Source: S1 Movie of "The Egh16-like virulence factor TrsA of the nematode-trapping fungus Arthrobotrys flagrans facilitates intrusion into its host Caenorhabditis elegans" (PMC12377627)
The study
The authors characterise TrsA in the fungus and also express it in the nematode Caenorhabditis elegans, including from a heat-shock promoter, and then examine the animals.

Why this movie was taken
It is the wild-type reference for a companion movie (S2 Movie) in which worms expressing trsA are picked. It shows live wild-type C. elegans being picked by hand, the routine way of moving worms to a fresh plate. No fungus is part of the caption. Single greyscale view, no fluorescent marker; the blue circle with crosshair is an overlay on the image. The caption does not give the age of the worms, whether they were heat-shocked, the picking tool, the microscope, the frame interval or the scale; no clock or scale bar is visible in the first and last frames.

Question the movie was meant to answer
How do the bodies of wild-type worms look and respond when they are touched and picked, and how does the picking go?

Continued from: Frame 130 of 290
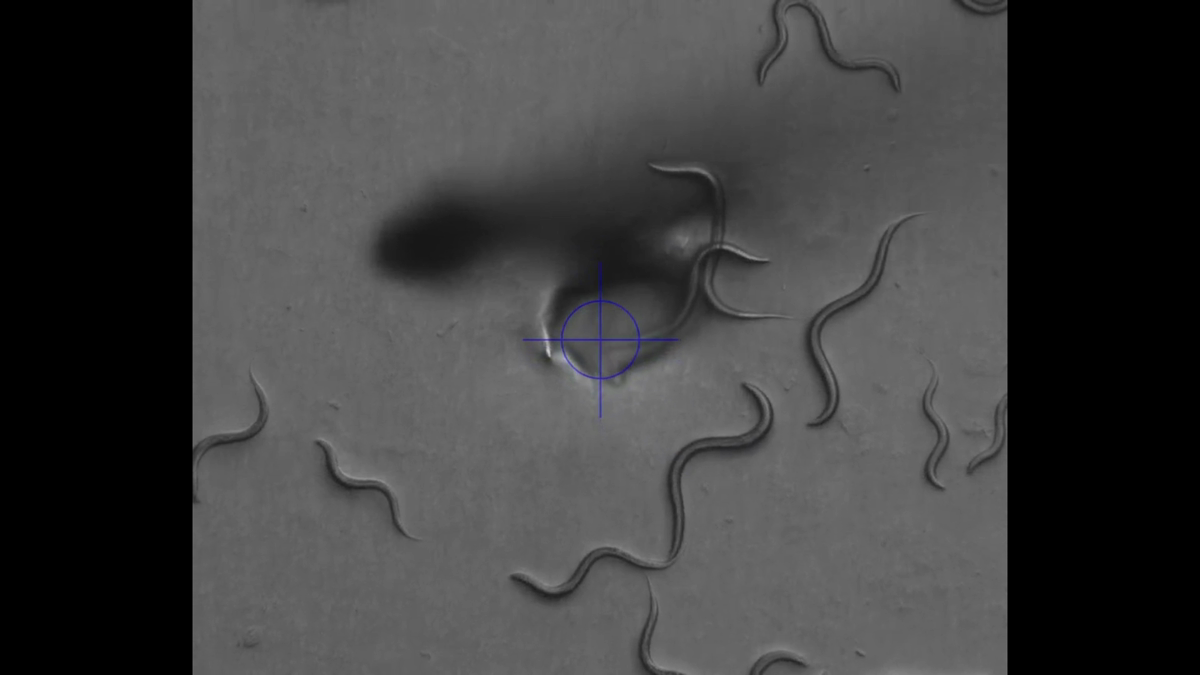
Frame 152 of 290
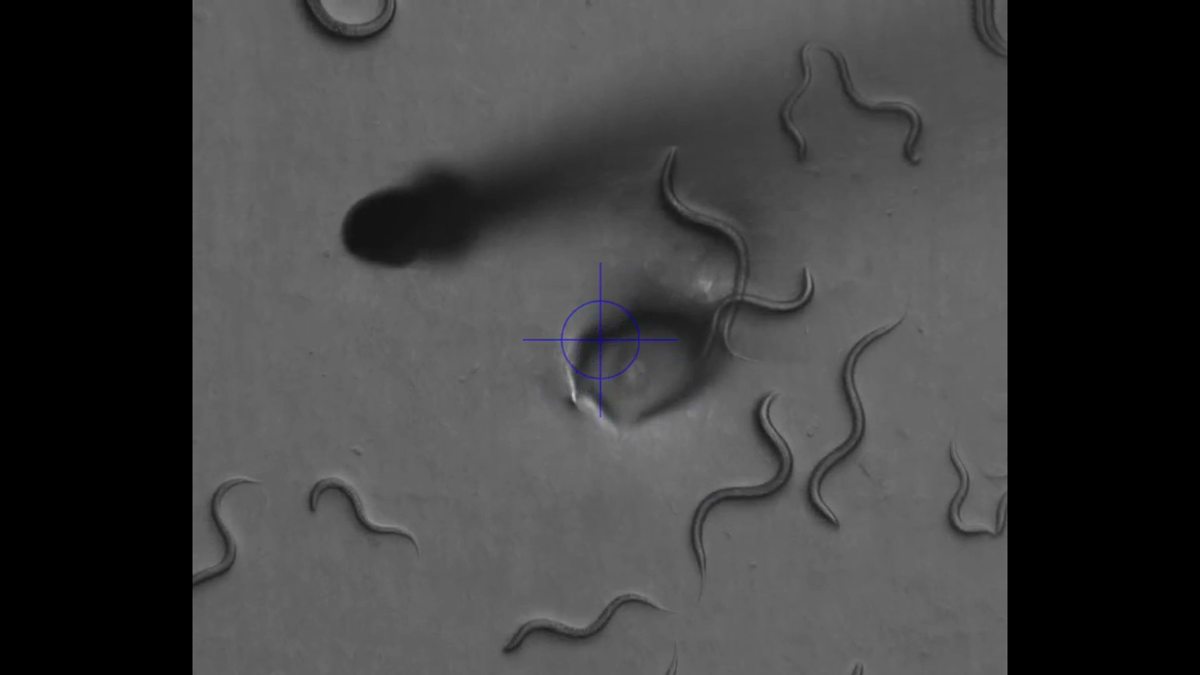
The worms are mostly crawling forward: blunt, probably head ends push on while thin tails withdraw along the same track. From other work, this is the forward motor program, with bends starting at the head and passing tailward. The plate shifts during the interval, so only movement relative to the agar mark counts.

The long worm beside the mark extends its blunt end under the shaft's shadow as its whip-like tail pulls in. Its companion draws more body off the rim and curls its free end into a smooth hook. The pair that touched only at their tapered ends has now separated completely, confirming that they were leaving in opposite directions. Another worm glides well past the mark, while a small one turns its end sideways to meet a neighbour, probably exploring.

The tool sharpens as it nears the surface, but it is over bare agar and touches no visible worm, so this movement is best read as unprovoked. A bump on its tip could be bacterial paste or the missing large worm; its silhouette cannot tell.

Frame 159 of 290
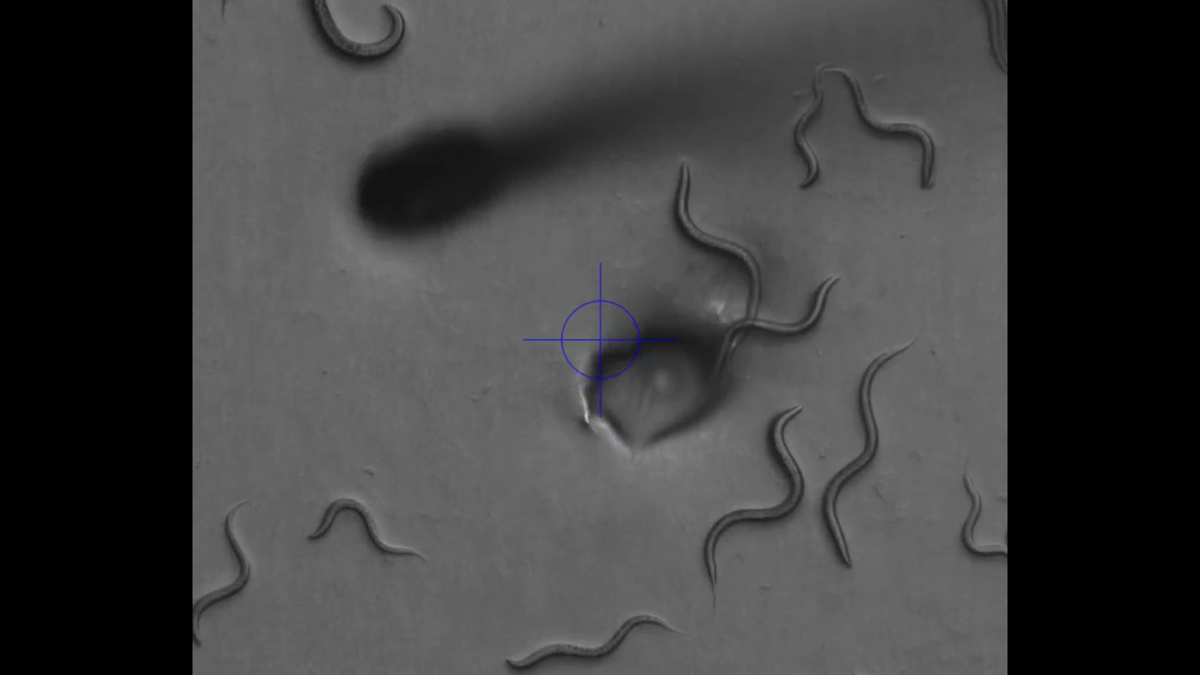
The tool is most likely pressed onto bare agar in this interval, beginning to lower whatever it carries, while the worms nearby go on crawling. After holding still with a sharp edge it shifts abruptly, and a bright rim of deformed agar appears beside its tip, like the shading seen when it dented the surface earlier. The whole plate jumps with it, so only movement relative to the mark counts. No worm is visible on the tool; its bump now merges with the tip, leaving capture of the large worm unconfirmed.

Several heads change their bend: the companion opens its hook and reaches outward, the small worm far from the tool relaxes its tight head hook, and a worm below the mark turns its head more sharply. Most likely, dorsal and ventral head muscles take turns contracting, letting the head sample its surroundings. Inside the mark a thin curved outline is now clear, probably a slender worm still there. The long worm advances slightly as its whip-like tail draws in beside the companion. Two neighbours below the mark pass side by side, headed in opposite directions, which argues against a shared flight from the tool.

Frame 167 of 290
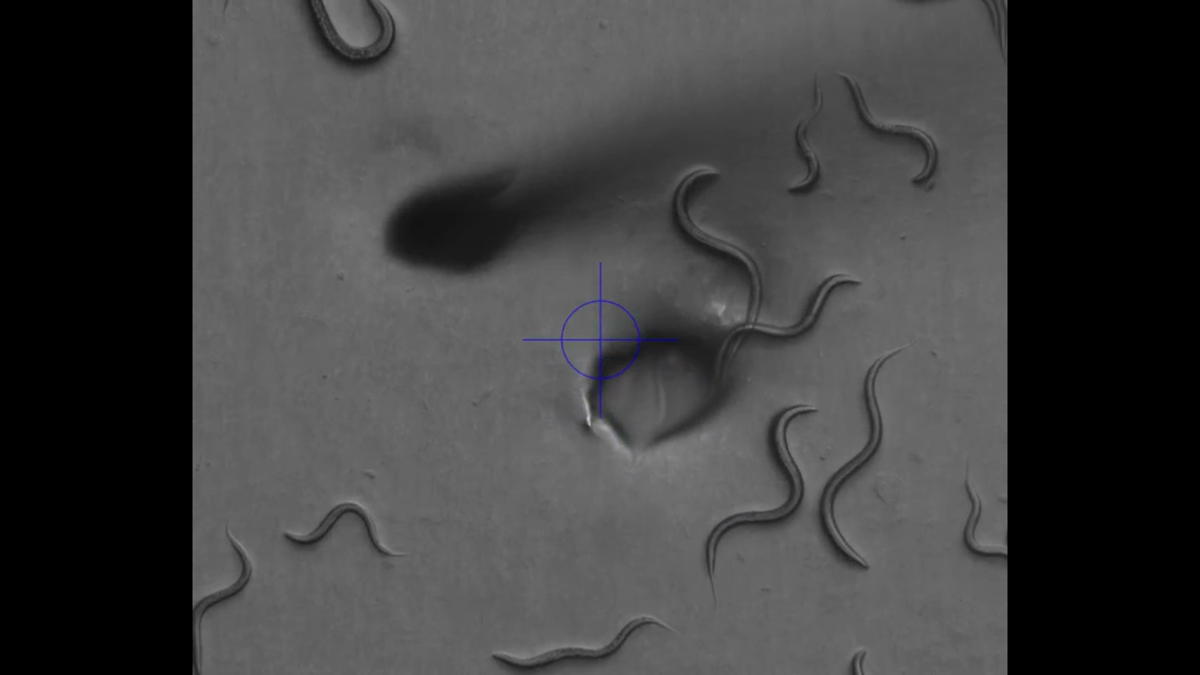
The picking tool slides off the spot where it had been pressed and turns, while the worms around it go on crawling and probing with their heads. It leaves a dark print that stays fixed on the plate and fades quickly, best explained by dented or wetted agar springing back; the tool has therefore been in contact with the surface. A tapered point then emerges along its tip. It could be the end of a worm held by surface moisture and lowered toward the agar, which would support the earlier pick, but a rotated tool edge or bacterial paste would look similar.

The long worm beside the mark carries its head from nearly straight into a smooth sideways hook, while its rear barely moves. Its companion and a worm below the mark also turn their heads, probably as muscle on one side contracts while the other relaxes. The long worm bends beneath the shaft, but the others do the same away from it, so touch or shadow need not be the cause. A thin body keeps sweeping across the floor of the agar mark, so a slender worm is alive and moving inside.

The pair farther off lose contact at their thin tails as each draws away behind its head, and the small worm far from the tool advances by a fraction of its length.

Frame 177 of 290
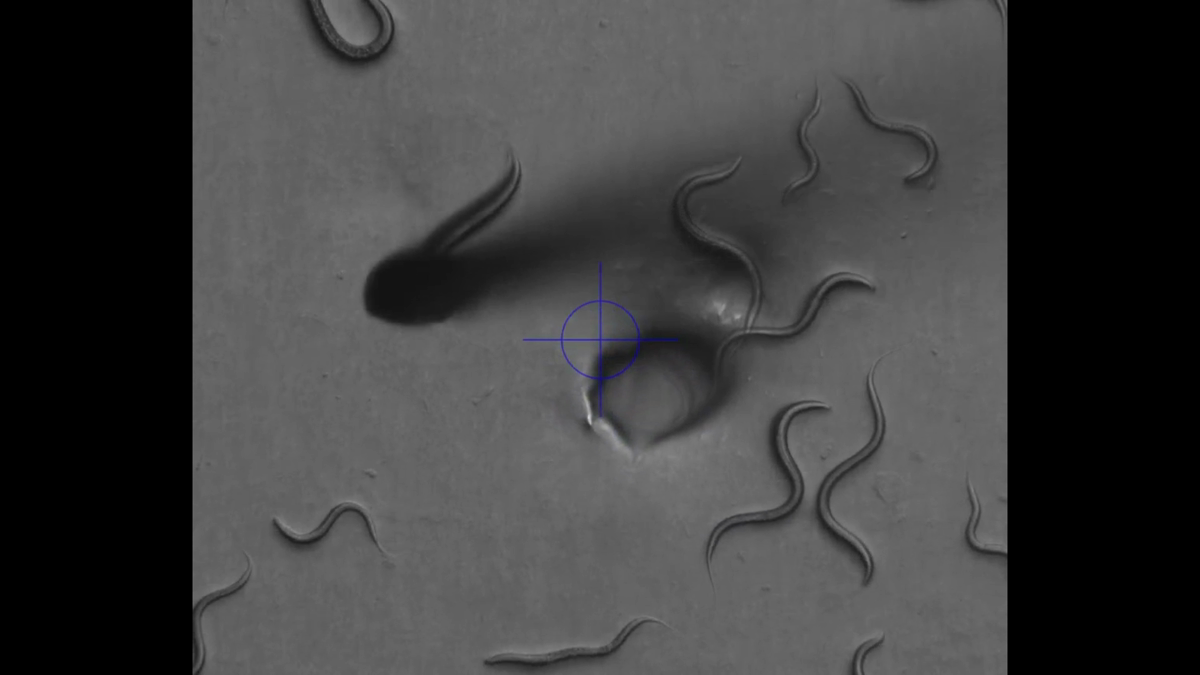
A worm is attached to the tool, so the earlier pick did hold an animal: the ambiguous tapered point resolves into a smooth, rounded body ending in a fine tip. It is probably the missing large worm, but the rest of its body is hidden, so one of the slender worms cannot be excluded.

The exposed end lengthens slowly, then abruptly, as the tool shifts away, while the worm's tip stays nearly in place and sharpens. Most likely the tip has touched the agar and the water film grips it as the tool draws off, beginning a release, although active uncurling could add to this. The visible part bends evenly, without kink, constriction or leak, consistent with intact cuticle and internal pressure after lifting.

The undisturbed worms keep crawling: the long worm opens its head hook outward, its companion arches its head, and one below the mark advances as its tail follows.

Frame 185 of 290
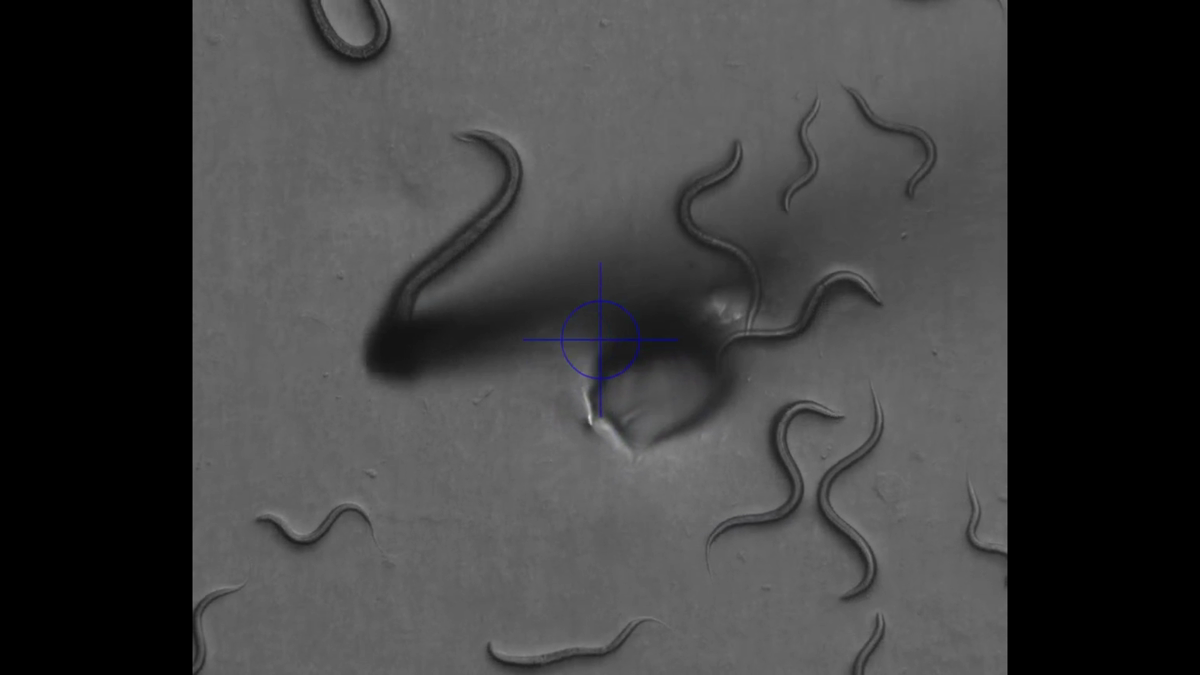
The picked worm is being handed back to the agar: the water film now holds its free part more strongly than the tool does, so the body peels off as the tool draws away. Its tip first swings slowly, then quickly, into a smooth hook. That hook afterwards stays nearly in place while the retreating tool uncovers a long, sharply focused stretch behind it. The bending is probably active contraction of muscle on one side, because the tip turns sideways instead of trailing toward the tool, though recoil on release could help. The broad body with its granular interior supports this being the missing large worm. Its exposed part keeps an even width, with no kink or leak, so cuticle and internal pressure seem to have survived lifting. One end is still hidden at the tool, so release is incomplete.

The untouched worms continue as before: the long worm and its companion swing their heads, and the worm below the mark hooks its head sideways while its tail follows.

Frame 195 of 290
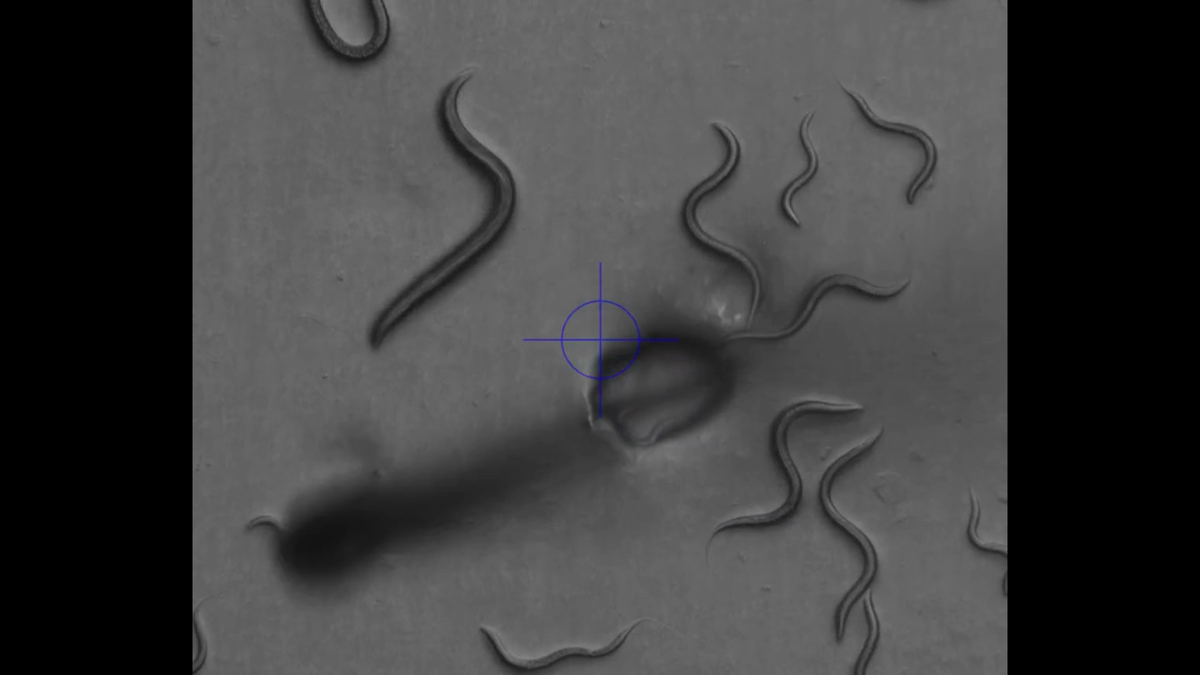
The picked worm is now free and propelling itself away from the tool, so it has come through lifting and release with working muscle. The last hidden end slips out early in the interval. The whole body then lies in focus, broad and even, with no kink, constriction or leak, strengthening the view that this is the missing large worm.

Its exposed tip opens its hook, straightens and bends the other way, as expected when dorsal and ventral muscles take turns contracting. Both ends then shift together toward that tip with the tool already clear, so neither drag nor elastic recoil explains it well. The leading end is the more finely tapered and probably the tail, so this may be a reversal; in other work, touch near the head triggers backing through the touch receptor neurons.

The tool, still defocused, moves over a small worm, but contact is unproven. The other worms keep swinging their heads and crawling.

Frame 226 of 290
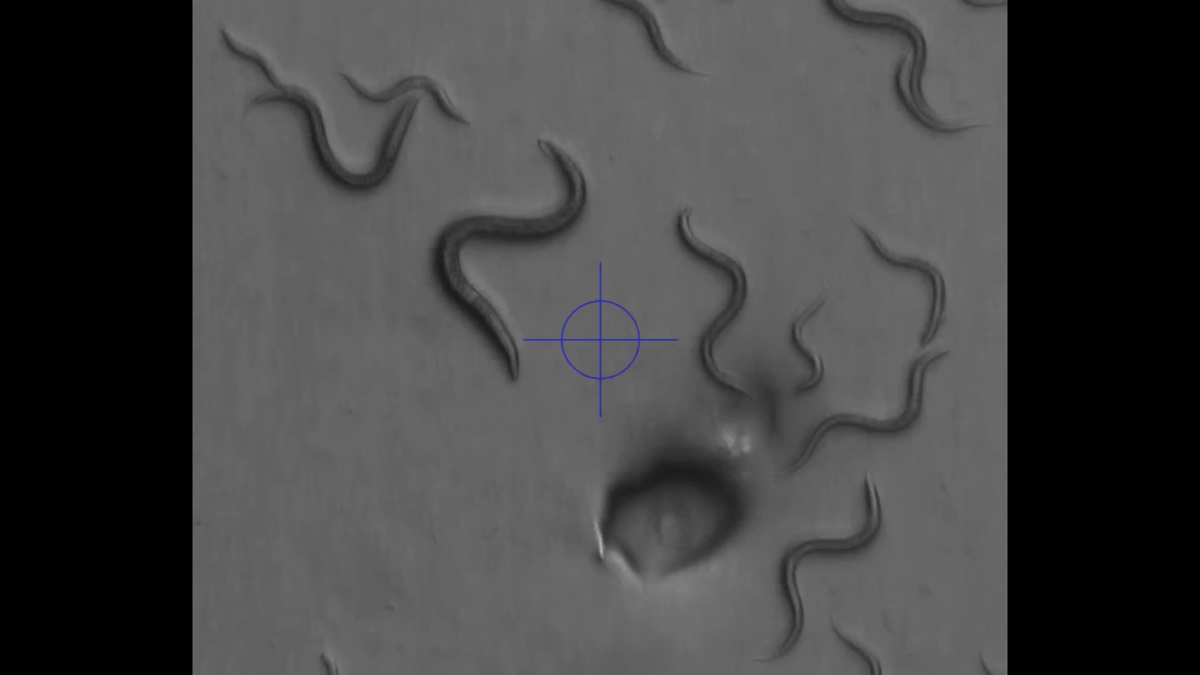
The picked worm keeps propelling itself after the tool has left the field, so its nerve-muscle circuit still produces organised crawling after lifting and release. Its finer end leads throughout: it sweeps outward, forms a new bend, then curls the opposite way, while the other end is drawn in along the same track, best explained by contraction waves alternating between the two sides. A pale spot marks the body about a quarter of its length from the trailing end; the large worm had one at the same place, and the two lengths agree within about 2%, so this is very probably that worm. The spot lies too far from mid-body for the vulva and is probably the back of the pharynx, which makes the trailing end the head and this a reversal. No bulge or leak appears.

The tool also catches the small worm, drags it just over half its body length, and leaves it behind. It lies unusually straight at first, then puts bends back into its body and crawls, so it too survives handling without visible damage.

The long worm and its companion advance head-first, pulling their thin tails off the rim of the agar mark. The plate then jumps, bringing another worm cluster into view.

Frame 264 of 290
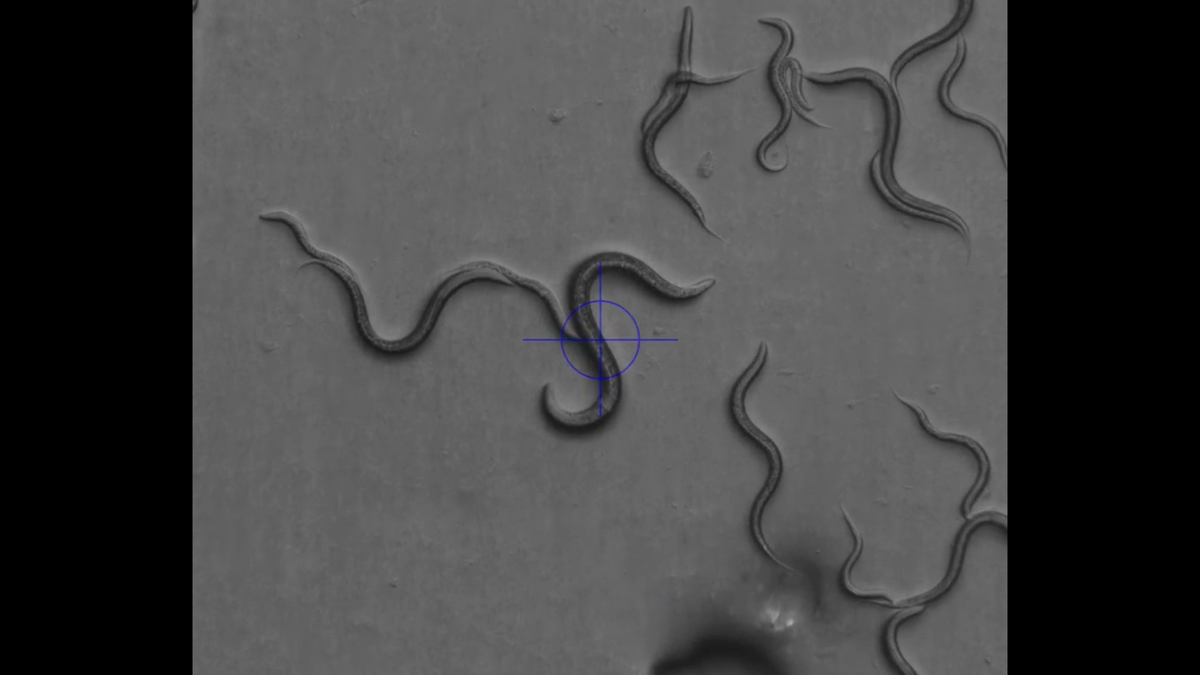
The picked worm keeps crawling with the tool out of view, evidence that lifting and release left its locomotor circuit and muscles working. Once the plate stops shifting, its leading end lays down a new bend and reaches outward while the rear is drawn in, best explained by contraction waves alternating between dorsal and ventral muscle. Its trailing tip first straightens, then curls off the old track into a smooth hook, too progressive for recoil. Sharper focus shows granular contents, probably gut, starting about a quarter of the body from the trailing tip, beside the pale spot; the part between there and the tip is clearer. That is the arrangement expected of a pharynx ahead of the gut, so the trailing end is probably the head and the worm is backing. The outline stays even, without kink or leak.

A small worm slides off a larger one and reaches the picked worm's flank near the end of the interval. The trailing end had begun to hook before that, so this touch did not start the bend, though it could add to it. In the newly viewed cluster, one worm extends its end outward, while another swings sideways to meet a neighbour. The companion by the agar mark bends its head but barely advances.

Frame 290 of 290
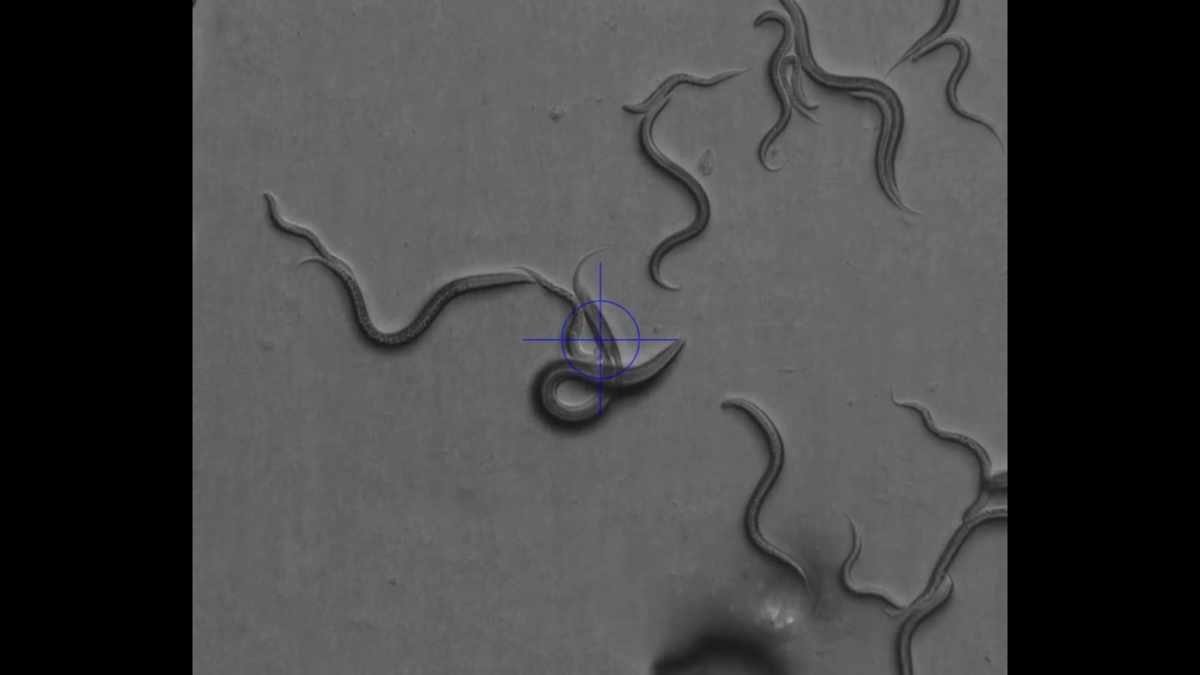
The picked worm turns sharply and crawls off in a new direction, showing that its nerve and muscle circuits can still coordinate a deep bend after picking. The end that had been trailing curls into a tight loop, slides across its own mid-body, then pushes out onto open agar. The opposite end stops advancing as the loop closes, then is drawn back along the old track and shows itself as a thin, whip-like tail. The head is therefore the formerly trailing end, and the crawl just before was backing.

From other work, long reversals often end in such a deep "omega" turn, and after touch to the head the turn is made toward the ventral side (PMC3614513). Touch by the tool may have started this sequence, but spontaneous reorientation is possible. The small worm already pressing on its flank stays there through the turn, so it may have helped end the backing, although the head had begun to bend earlier. Another worm meets the tail only after the loop has formed, so that contact did not trigger it.

Even in this tight loop the body shows no kink or leak, consistent with a flexible, intact cuticle under pressure: the wild-type baseline after one pick and release.

